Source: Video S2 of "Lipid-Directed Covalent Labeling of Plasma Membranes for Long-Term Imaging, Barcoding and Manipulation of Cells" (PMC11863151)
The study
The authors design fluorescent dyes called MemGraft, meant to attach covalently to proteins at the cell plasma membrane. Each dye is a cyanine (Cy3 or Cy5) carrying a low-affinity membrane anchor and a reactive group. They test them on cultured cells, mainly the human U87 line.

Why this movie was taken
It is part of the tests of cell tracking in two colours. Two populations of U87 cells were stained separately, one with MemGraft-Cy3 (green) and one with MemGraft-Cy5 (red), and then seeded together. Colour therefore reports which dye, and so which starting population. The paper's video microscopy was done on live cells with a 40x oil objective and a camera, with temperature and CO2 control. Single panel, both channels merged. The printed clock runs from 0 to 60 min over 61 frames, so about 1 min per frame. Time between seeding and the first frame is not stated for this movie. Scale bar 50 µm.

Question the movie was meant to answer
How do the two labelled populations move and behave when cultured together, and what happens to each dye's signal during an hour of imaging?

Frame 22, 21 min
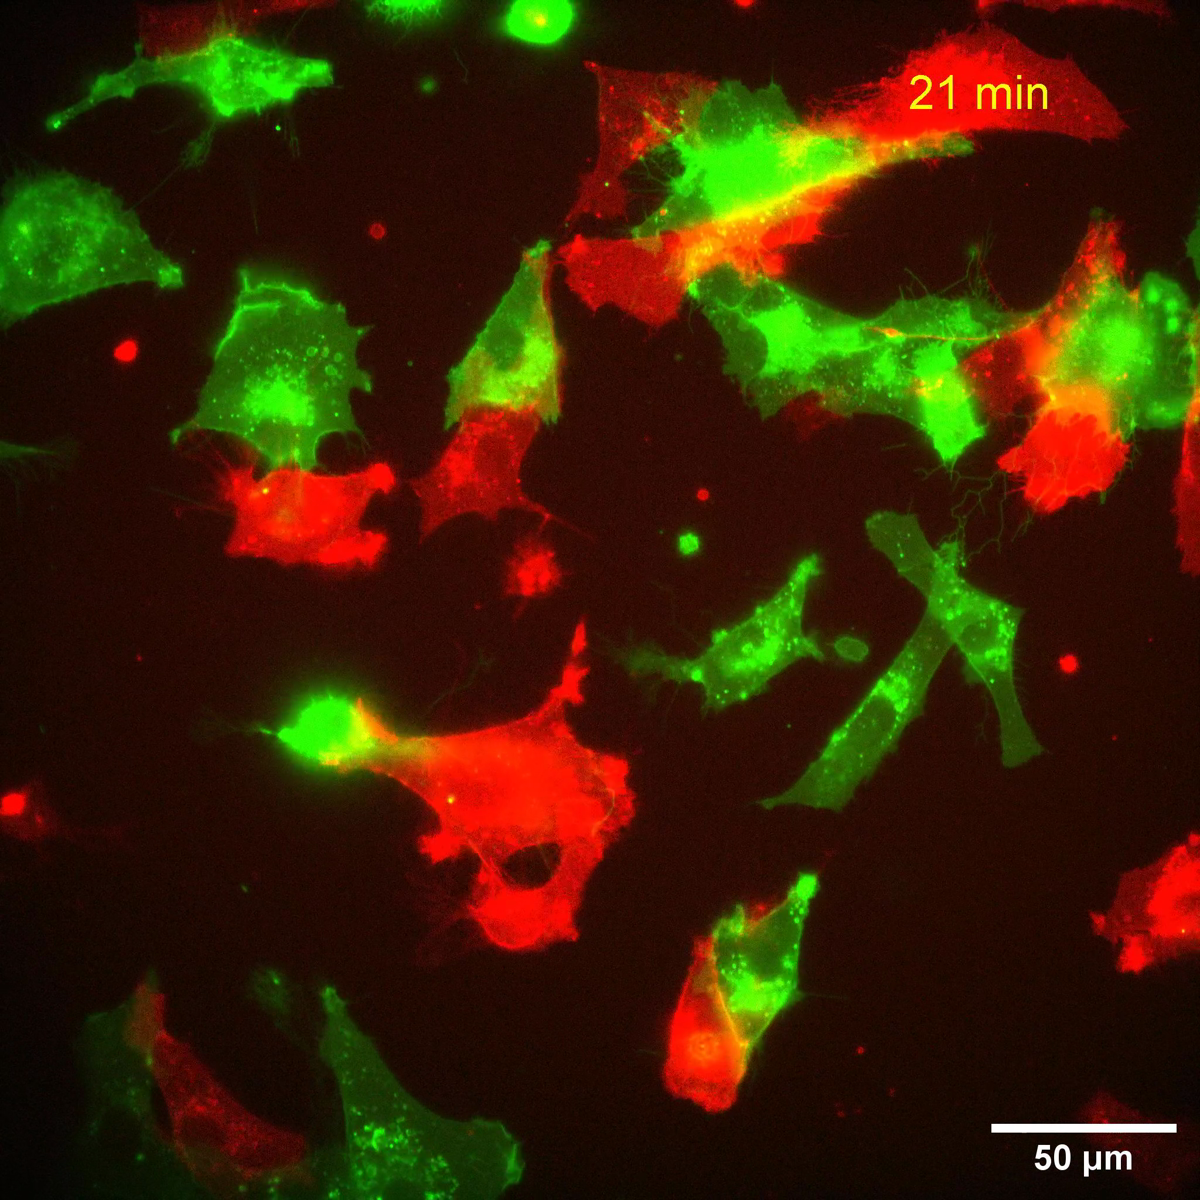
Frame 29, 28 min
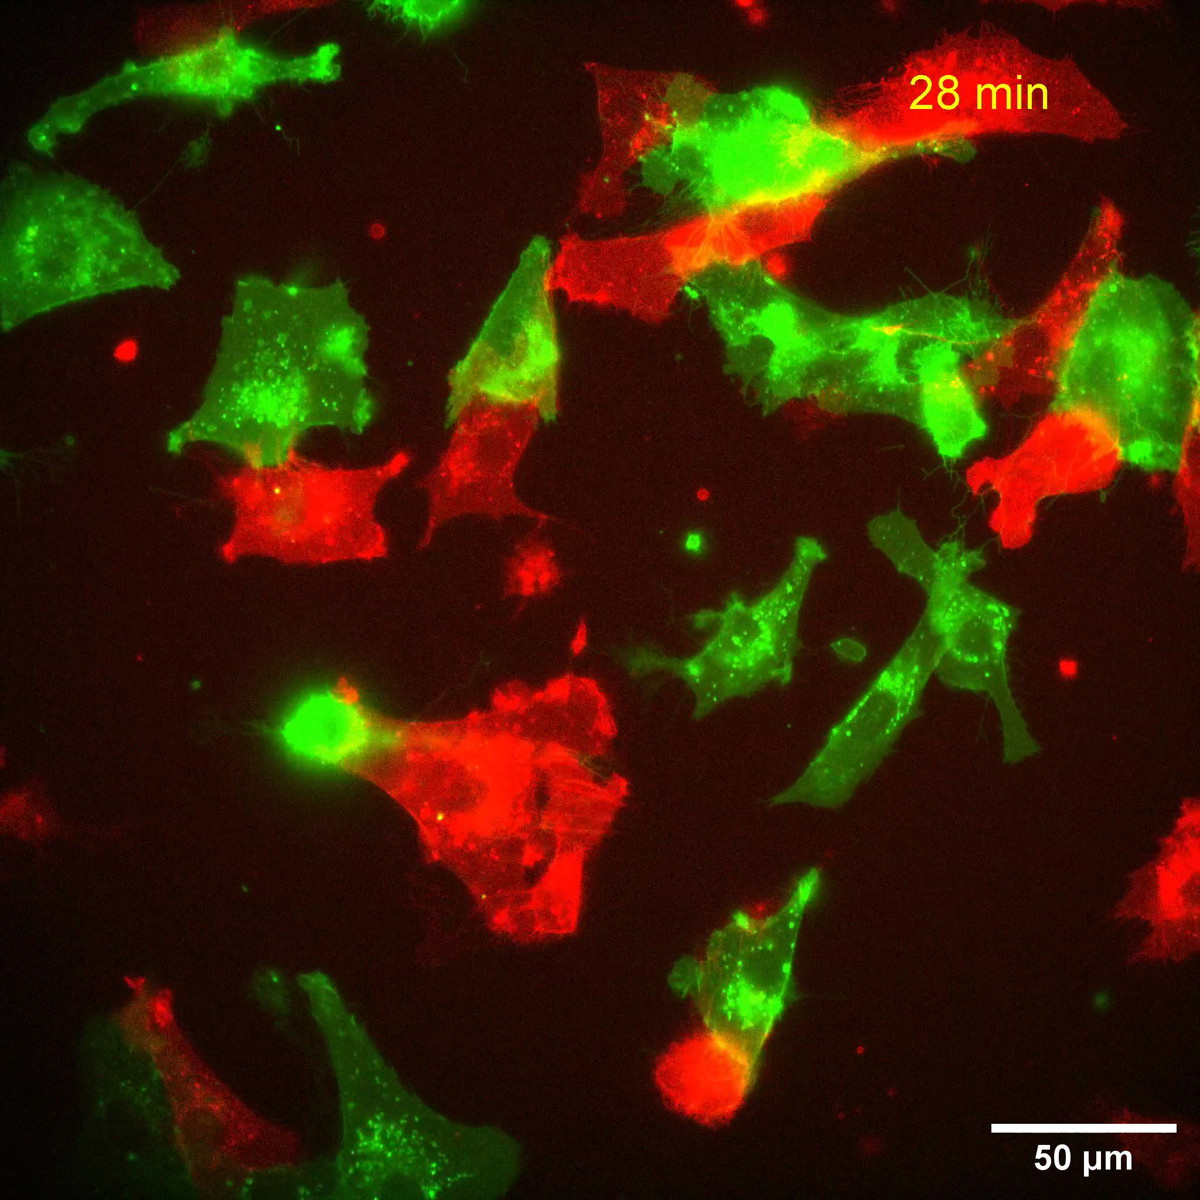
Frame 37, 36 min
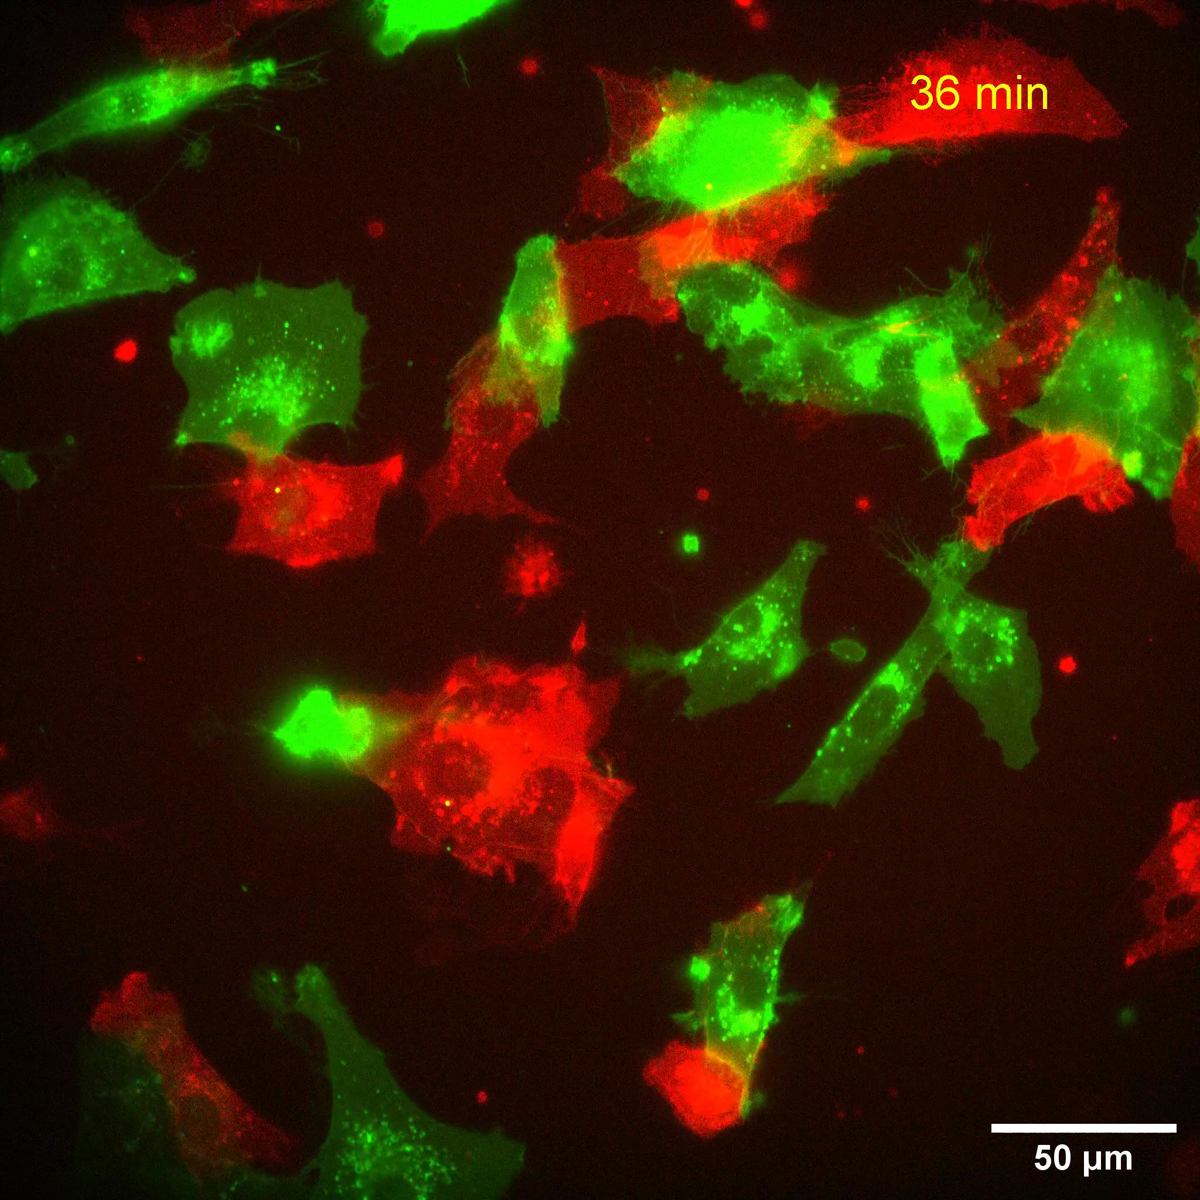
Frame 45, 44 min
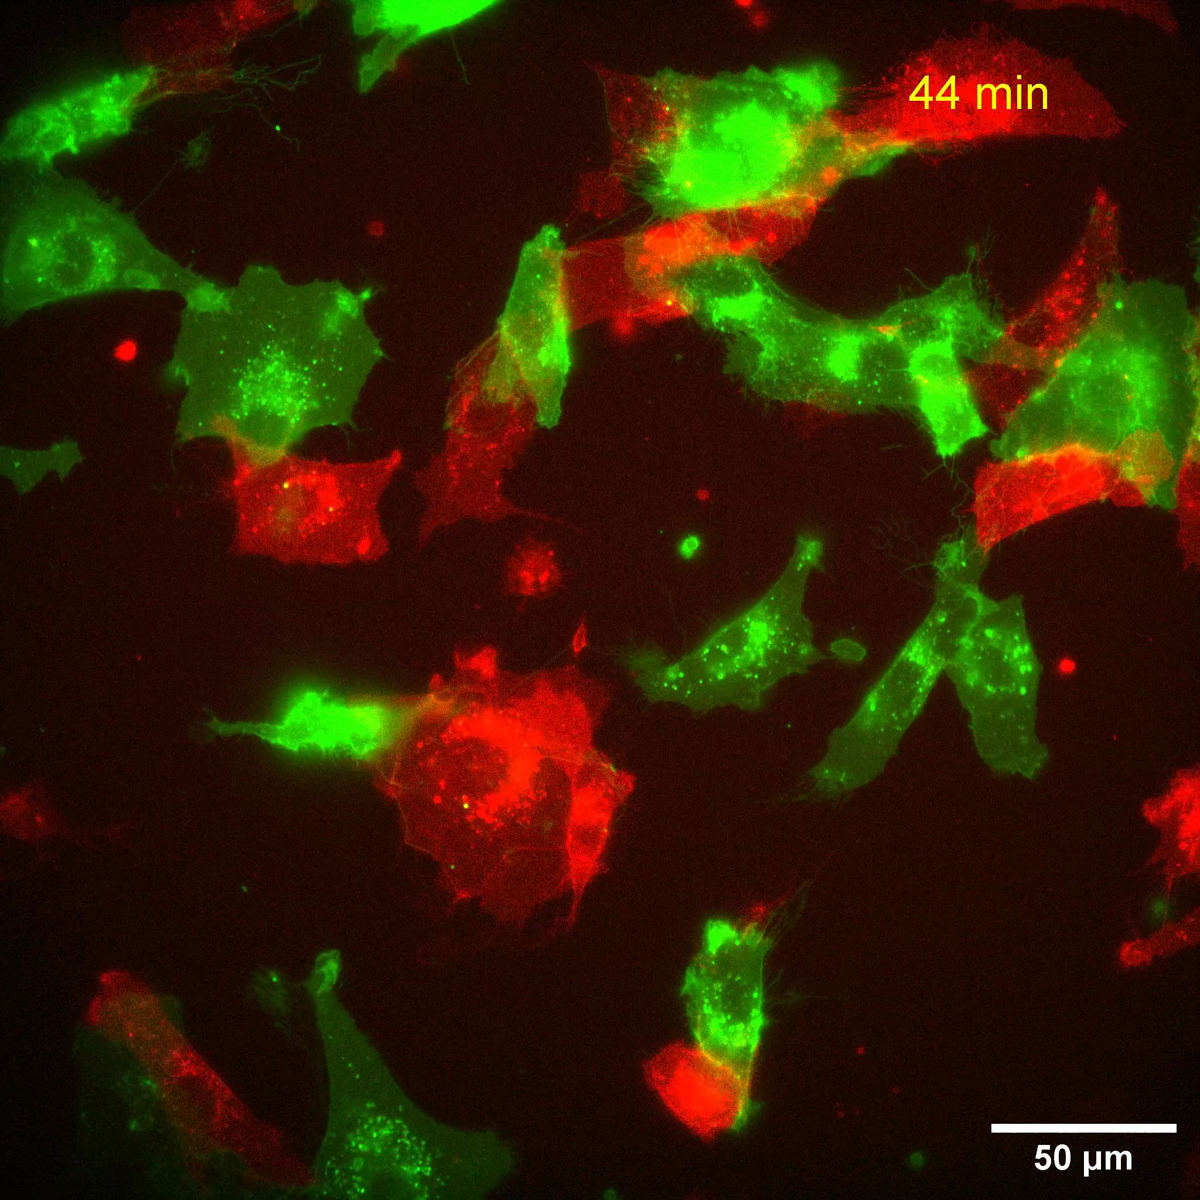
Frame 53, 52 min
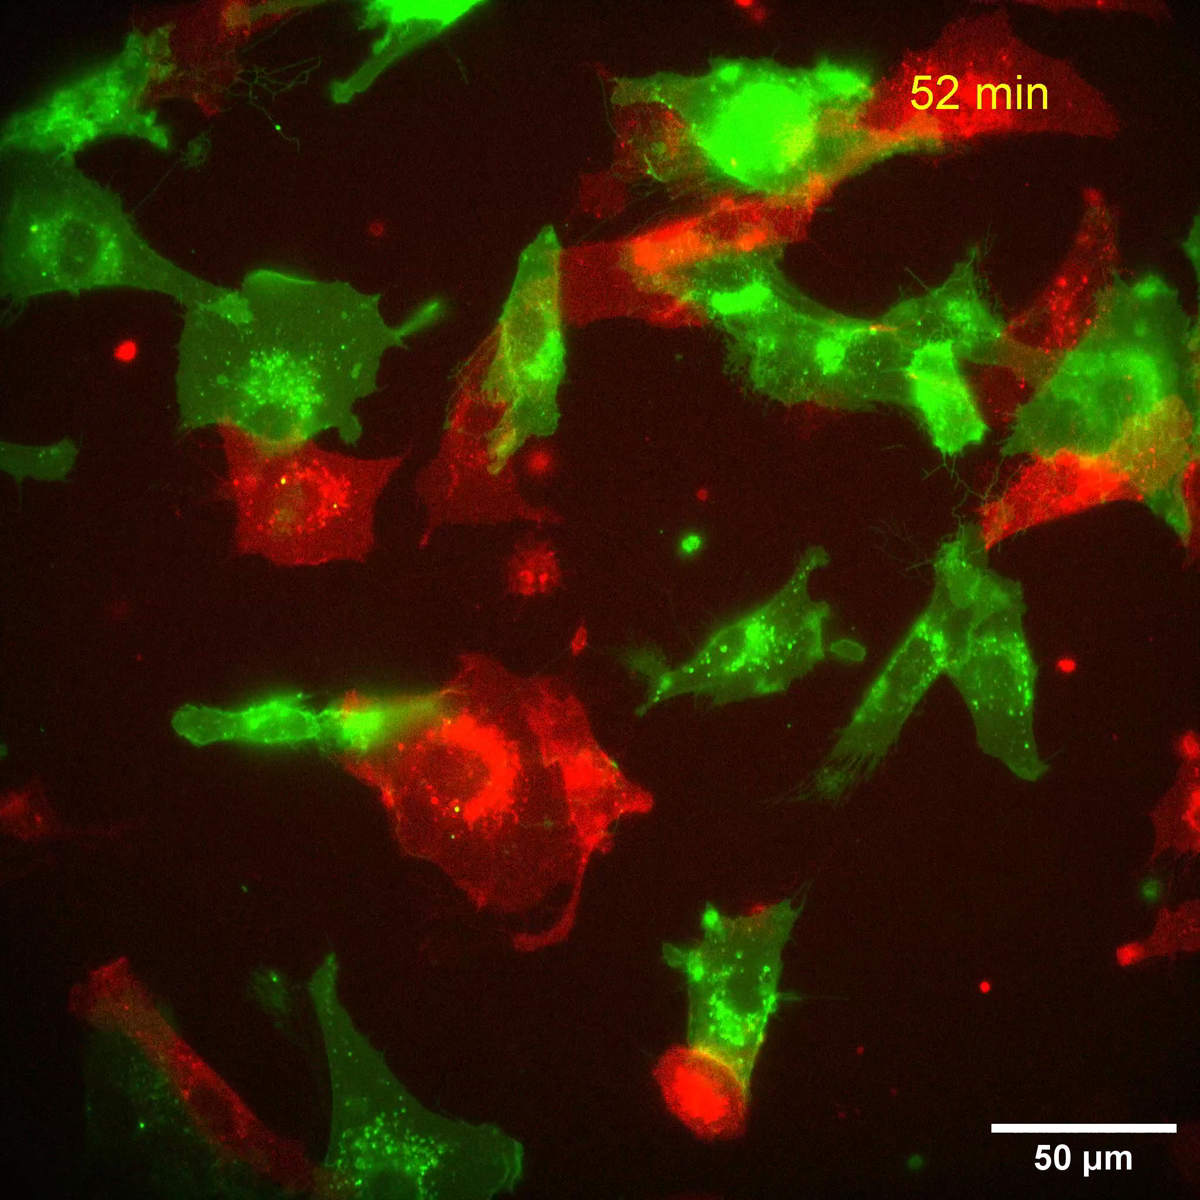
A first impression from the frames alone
The Cy3 process seems to leave a membrane footprint that persists under or beside the Cy5 cell. The branched Cy3 end disappears at 16 min, but fine mixed or Cy3-bearing lines remain along the same margin at about 17-27 min. Small Cy3-bearing branches stay at the right corner to the end, and the corner stays near them for many minutes before a lobe pushes past. Torn or anchored retraction fibres are the likely source (inference). They would provide a datable trail of one population that the other crosses, and a source of material it could take up. They might also pin or guide the Cy5 edge.

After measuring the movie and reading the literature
Retracting cell arm leaves membrane threads behind
In one recorded event, a green-labelled tumour cell snapped back an arm lying across a red-labelled neighbour, and fine green membrane threads stayed behind for 44 minutes; some shifted at first, others stayed put, and the red cell later pushed past them.

What this movie cannot test comes first: it has no depth information and no adhesion label, so whether the threads are glued to the dish, lie under the Cy5 cell, or are torn from their parent is inferred. The detailed account rests on one event.

At the start a slender Cy3 process lies across a broad Cy5 cell and ends in two spread feet at its right margin. The lower foot withdraws first; between 15 and 16 min the whole end lets go and the shaft springs back as an out-of-focus bulge. Fine Cy3 lines remain to the last frame, 44 min later, with about 10-20% of the earlier local signal. They exceed what Cy3-poor Cy5 membranes show, and the stage does not drift. The observation is real.

Is it a footprint? Partly. Late lines lie where the branches had been: 88% of ridge pixels within 5 px against 18% by chance, and 79% within 3 px of an early line against 48% for small shifts. One line and one spot hold position for about 40 min. At 48-60 min the Cy5 cell pushes about 14 µm beyond a Cy3 line that hardly moves, which favours anchoring. Against this, other threads moved several µm in the first 15 min, one together with the Cy5 edge, so the reader's refutation test is met for those. The fixed spot was already present from about frame 5, so part of the pattern is older than the recoil. Cy3 lines also occur on the left margin.

Does it repeat? Of four places where Cy3 withdrew from a Cy5 cell, two show threads with the Cy5 cell across them and two do not. In Video S1, two of five chosen areas show clear fibre fans after withdrawal.

Guidance is not shown. The Cy5 edge was steady in three directions near the threads, but not in a fourth between them, and at one level it had settled before the Cy3 line arrived. Uptake was not seen.

The source paper does not mention this in the passages read, nor does Figure 8 or S14 mark it. U87 retraction fibres are described, and membrane tracks from fibroblasts are known to be gripped, engulfed and followed by cancer cells. What is added is one timed, two-colour example between two U87 cells. Many events with TIRF or confocal and an integrin label would be needed for more.

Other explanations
1. Cy3 membrane stuck to or passed onto the Cy5 surface: about 10% for the stable set; about 40% for the mobile f16-25 line, which moved with the Cy5 edge (r=0.62, n=11). Against, for the stable set: it did not move when the lobe advanced (35).
2. Tethers still joined to the Cy3 cell: about 40%, compatible with retraction fibres. The line at y about 755 runs towards the soma; glare hides any join.
3. Bleed-through, compression or display artefact: about 2%. Cy3-poor Cy5 areas lack such lines (6), and at the corner blob high-passed Cy5 is negative (-1 to -42).
4. Cy3 threads pin or guide the Cy5 edge: about 10%, not shown, n=1 cell. For: edge SD 1.0-1.2 px in f27-48 at -20, 0 and +10 deg. Against: the neighbouring -10 deg ray had SD 5.1 (9); at y 790-812 the edge had already settled near 620-630 before the Cy3 line reached about 623 at f43 (21, 35); the Cy5 cell has its own fibres there (13).
5. Uptake by the Cy5 cell: about 5%. Signal did not fall (10) and no fragment was seen moving inwards; no dedicated tracking of internal puncta was done.

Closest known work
Nearest: PMC10431708 (opened). Fibroblasts leave integrin-beta5-anchored membrane tracks from retraction fibres; cancer cells adhere to them, pinch and engulf them, and follow them. Same: membrane left by one cell and crossed by another. Differs: fibroblast donors and tested function; here U87 with U87, one detailed event, no function shown.
PMC10826056 (opened): retraction fibres and migrasomes in U87MG and LN229. Same cell line and structure; no second-colour neighbour in the passages read.
PMC11473597 (opened): review; migrasomes are engulfed by neighbours or stay as footprints.
PMC8257581 (opened): long-lived footprints guide later cells; functional, not a traced membrane remnant.
PMC9091308 (abstract only): vesicle-rich trails in breast cell migration.
Left as new: only a timed two-colour example of recoil and later crossing between two U87 cells.

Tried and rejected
Drift: excluded (a first try in a check used poor coordinates). Bleed-through: excluded with Cy3-poor Cy5 areas (6); the 'TR red lobe' box was dropped because it holds Cy3 cells and the clock. The f27-36 fibre fan looked Cy5-free but Cy5 there is 99-132 against background 46-47 (13), so it is not proof of bare-substrate anchoring. A peak tracker at y 800-832 jumped between features after f26, so its later correlations are dropped (13) in favour of kymographs (21). The spot at (548,823) was first counted as left by the recoil; a check shows it from about f5. Edge radii at 60-120 deg are unreliable because the lobe has holes (9). The spot's brightening was not read as accumulation: focus, thinning or bleaching of Cy5 could do it.

